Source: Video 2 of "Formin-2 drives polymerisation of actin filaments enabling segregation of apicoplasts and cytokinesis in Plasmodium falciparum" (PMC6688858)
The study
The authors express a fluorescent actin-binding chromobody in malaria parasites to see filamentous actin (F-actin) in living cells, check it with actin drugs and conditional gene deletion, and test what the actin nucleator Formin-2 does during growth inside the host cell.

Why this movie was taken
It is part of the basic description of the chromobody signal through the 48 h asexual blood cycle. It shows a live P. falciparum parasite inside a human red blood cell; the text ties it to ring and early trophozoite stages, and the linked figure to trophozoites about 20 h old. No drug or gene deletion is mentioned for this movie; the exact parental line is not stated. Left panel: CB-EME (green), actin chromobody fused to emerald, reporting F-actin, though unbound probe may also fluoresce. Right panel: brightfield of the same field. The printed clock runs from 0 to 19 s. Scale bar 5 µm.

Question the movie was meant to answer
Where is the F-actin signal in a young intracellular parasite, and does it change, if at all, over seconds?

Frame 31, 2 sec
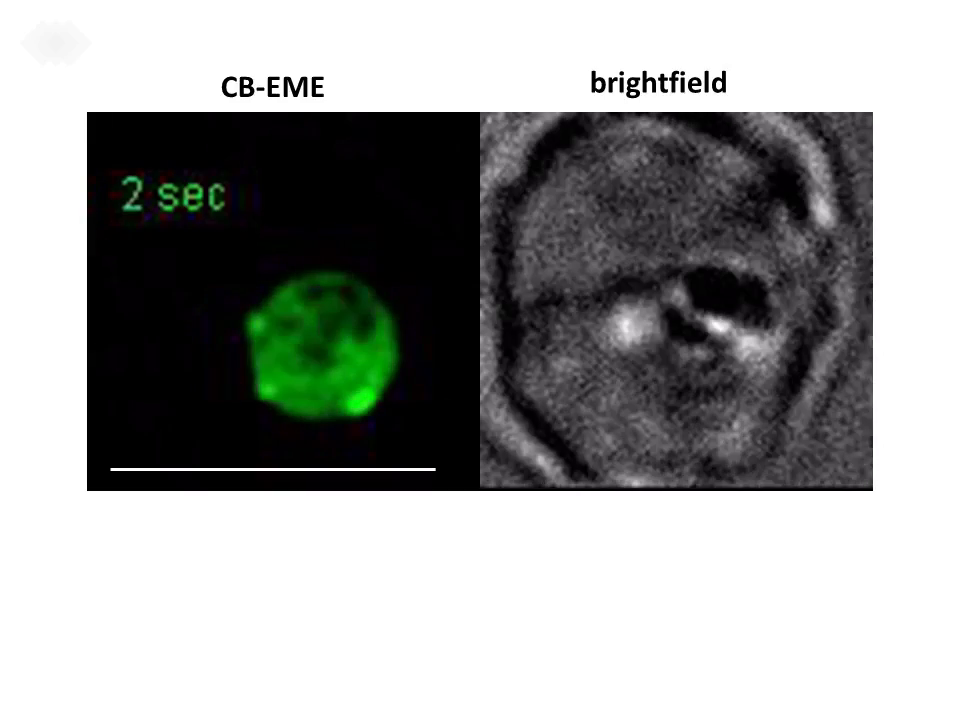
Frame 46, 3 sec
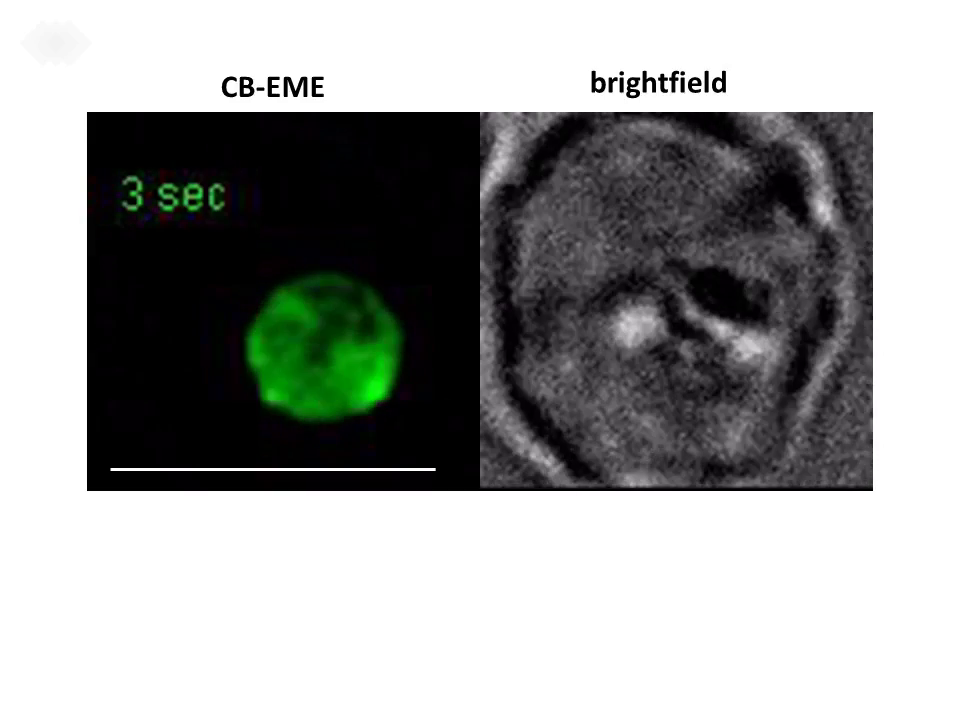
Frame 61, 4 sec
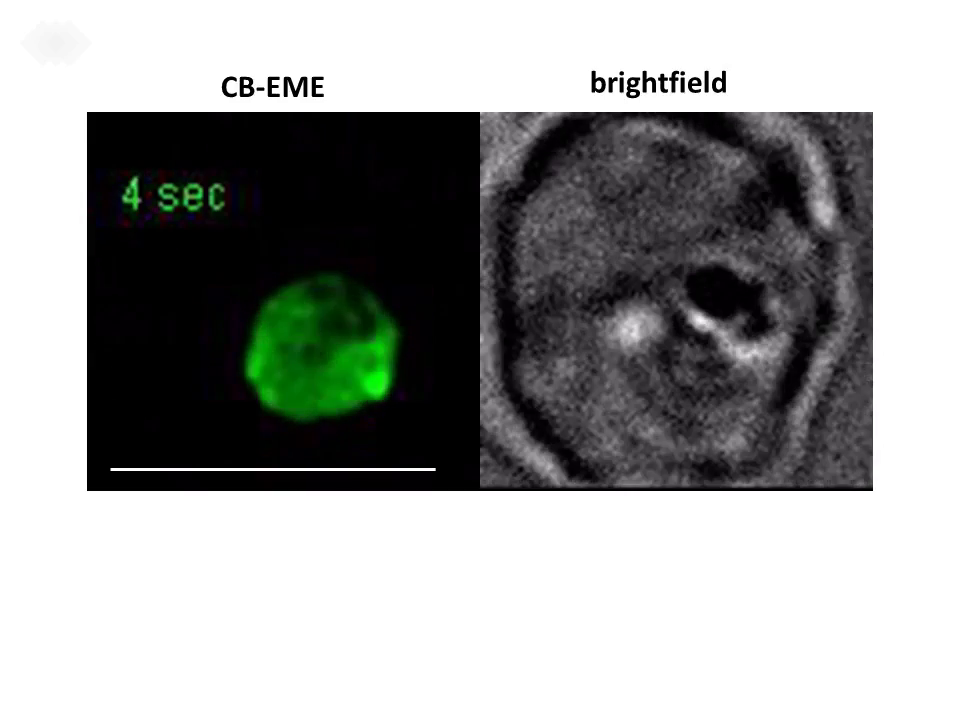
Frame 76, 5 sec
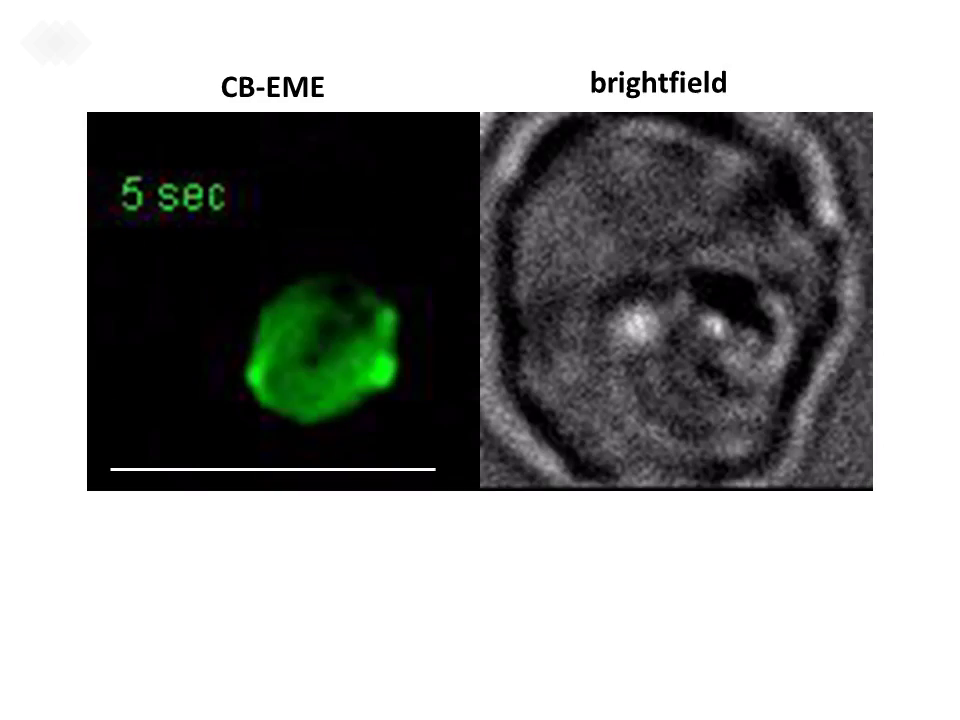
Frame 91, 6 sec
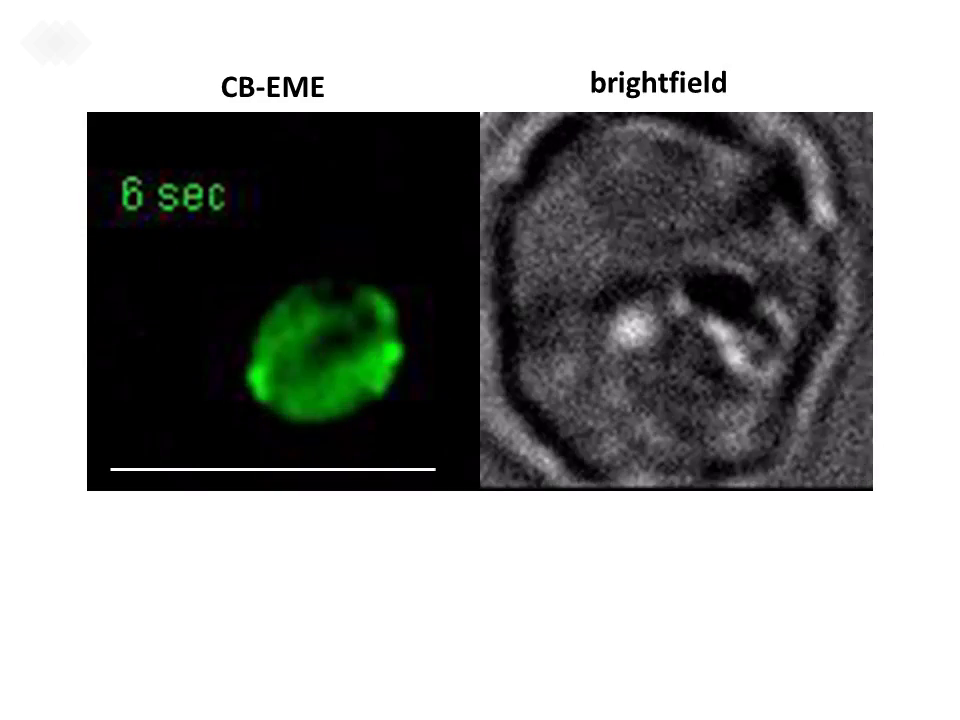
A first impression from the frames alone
Cortical foci on opposite flanks travel around the edge together while the interior does not turn. Seen: from 2 to 5 s the leading focus advances by about 35-40 degrees around the outline. The uppermost focus on the opposite flank moves by a similar angle in the same sense, through a weak elongated stage at 3-4 s (my estimate from the sheets). The probe-poor region and the dark body stay on the same side. Inference: the similar angles suggest a surface layer turning over a stationary interior, such as a cortical flow, a sliding membrane skeleton or a circulating assembly wave, more than independent wandering of foci. The notes stress unequal steps from second to second, but the summed angles over 3 s are close. A cortex shearing around a young intracellular parasite would be unexpected, because the known actin-myosin motor is mainly studied in motile stages. Weak points: the uppermost focus cannot be tracked without ambiguity through its dim stage, and a 3D tilt could move surface foci while the vacuole stays near the axis.

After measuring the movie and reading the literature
Some actin spots travel; whole edge does not
In one young malaria parasite an actin-probe spot slid about 65 degrees around the edge in five seconds while the interior stayed still, but only two of six tracked spots clearly travelled, so a turning surface layer is not shown.

The claim is that actin foci on opposite flanks of a young malaria parasite travel round its edge together, as though a surface layer turned over a fixed interior. The decisive tests, fast volumes with a surface marker and loss of myosins, cannot be run here. No other opened movie is comparable, so everything below is one cell and 20 images a second apart. The tests that could be run went mostly against the claim.

The angles themselves are right. From 2 to 5 s the lower-right focus advances 42-47 degrees and the upper-left peak 37-38 degrees in the same sense. The interior turns by 2 degrees, and the same measurement recovers imposed turns to within 2 degrees. The parasite is not spinning as a whole over 0-5 s.

'Together' fails. Of six foci tracked for at least four images, two travel clearly, both counter-clockwise on the right flank; four do not. A focus lying between the claimed pair stays at 214-222 degrees while it fades, where a turning shell would have carried it to about 250 degrees; that stretch of edge is empty. The upper-left focus is still while the leading one covers 19 degrees, then dims, lengthens and reappears 28 degrees on in one step. This may be one accumulation dying and another growing. Over the movie the flanks' shifts are uncorrelated (r = 0.06), though 0.59 in the first nine steps.

Some results speak for coordination. The rim at 5 s matches the rim at 2 s best after a 38-degree turn, a gain reached by 3 of 105 unrelated pairs, and both travelling foci share one direction. Others weaken any flow reading: outline area falls 10% from 3 to 5 s, brightfield changes at 4-5 s, and the interior turns clockwise by up to 28 degrees after 5 s. Tilt or focus change may therefore contribute to later movement, including that of the second travelling focus. They do not explain the leading focus at 0-2 s, when area and interior were steady.

What is seen is one protruding focus moving about 65 degrees in 5 s, near 0.2 µm per second, over a still interior. Its cause is untested. The paper already prints this cell with arrowheads on that focus and reports second-scale peripheral islands in about 60% of such parasites. Relatives are peripheral flow in intracellular Toxoplasma and much faster drug-stabilised protrusions circling extracellular Toxoplasma. Only the speed, direction and still interior are added. I judge the turning-cortex reading not supported.

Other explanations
(a) Coherent turning of the whole cortex over a fixed interior (first reader), about 7%. For: A and B sums close over 3 s; rim match +38 deg; interior +2 deg. Against: static C, B still during A's first 19 deg, 4 of 6 tracks not travelling, uncorrelated flanks.
(b) Regional flow or assembly wave on the right flank only, about 12%. For: 2 of 2 directed tracks there, same sense. Against: lower-right track at 7-15 s, same flank, hardly moves.
(c) Tilt or focus change sweeping oblique ridges through the plane, about 12% as main cause, and a likely contributor after 3-4 s. For: area falls 10% from 3 to 5 s (18,110 to 16,301 px), brightfield correlation falls to 0.68-0.75 at 4-5 s (0.95 for 0-2 s), interior turns clockwise from 5 s. Against: A moves at 0-2 s without these; tilt about an in-plane axis would carry rim spots across the face (geometry).
(d) Whole-parasite rotation about the viewing axis over 0-5 s, about 2%. Against: interior steady, with a working positive control.
(e) Noise, compression or deconvolution artefact, about 2%. Against: foci are bright, bulge from the outline and persist; at most about 1% of pixels reach 250.

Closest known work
Nearest, opened: PMC6688858 (source). Same: this cell, with the moving focus arrowed and second-scale peripheral changes reported; bidirectional peripheral actin flow kymographed in intracellular Toxoplasma. Differs: no direction, speed or comparison with the interior for P. falciparum.
PMC11631758 (opened): jasplakinolide-stabilised actin protrusions circle extracellular Toxoplasma tachyzoites at 5.7 µm/s. Same: protruding actin travelling round an apicomplexan cell. Differs: genus, drug, extracellular, about 25 times faster.
PMC6744512 (opened): actin and vesicle flow both ways in intracellular Toxoplasma; the passages read do not treat blood-stage Plasmodium.
Not opened, abstract openings only: PMC9206115, PMC5762918 (cortical travelling waves in animal cells); PMC10439200 (P. falciparum formins). Gruring et al. 2011, cited by the source, was not found.
Left as new: only the measured speed and direction of a focus the paper already arrows, and the still interior over 0-5 s.

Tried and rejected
Rigid shell: rejected by static C, asynchronous steps and 4 of 6 non-travelling tracks. Whole-cell spin: rejected for 0-5 s by interior correlation with positive control. Flank cross-correlation over the whole movie: r 0.06; 0.59 over 9 steps, too few to rely on. Steady circulation: overlapping 3 s windows from 1, 2, 3 s give 34, 38, 24 deg, one event, then -10 to +6 deg. My earlier reading of a single travelling spot over a still interior for 6 s was narrowed after a check: a second focus travels, and the interior turns from 5 s. Video 3 jasplakinolide foci not tracked (late-stage, drifting). Brightfield rotation is weak from 4 s because the pattern changes.

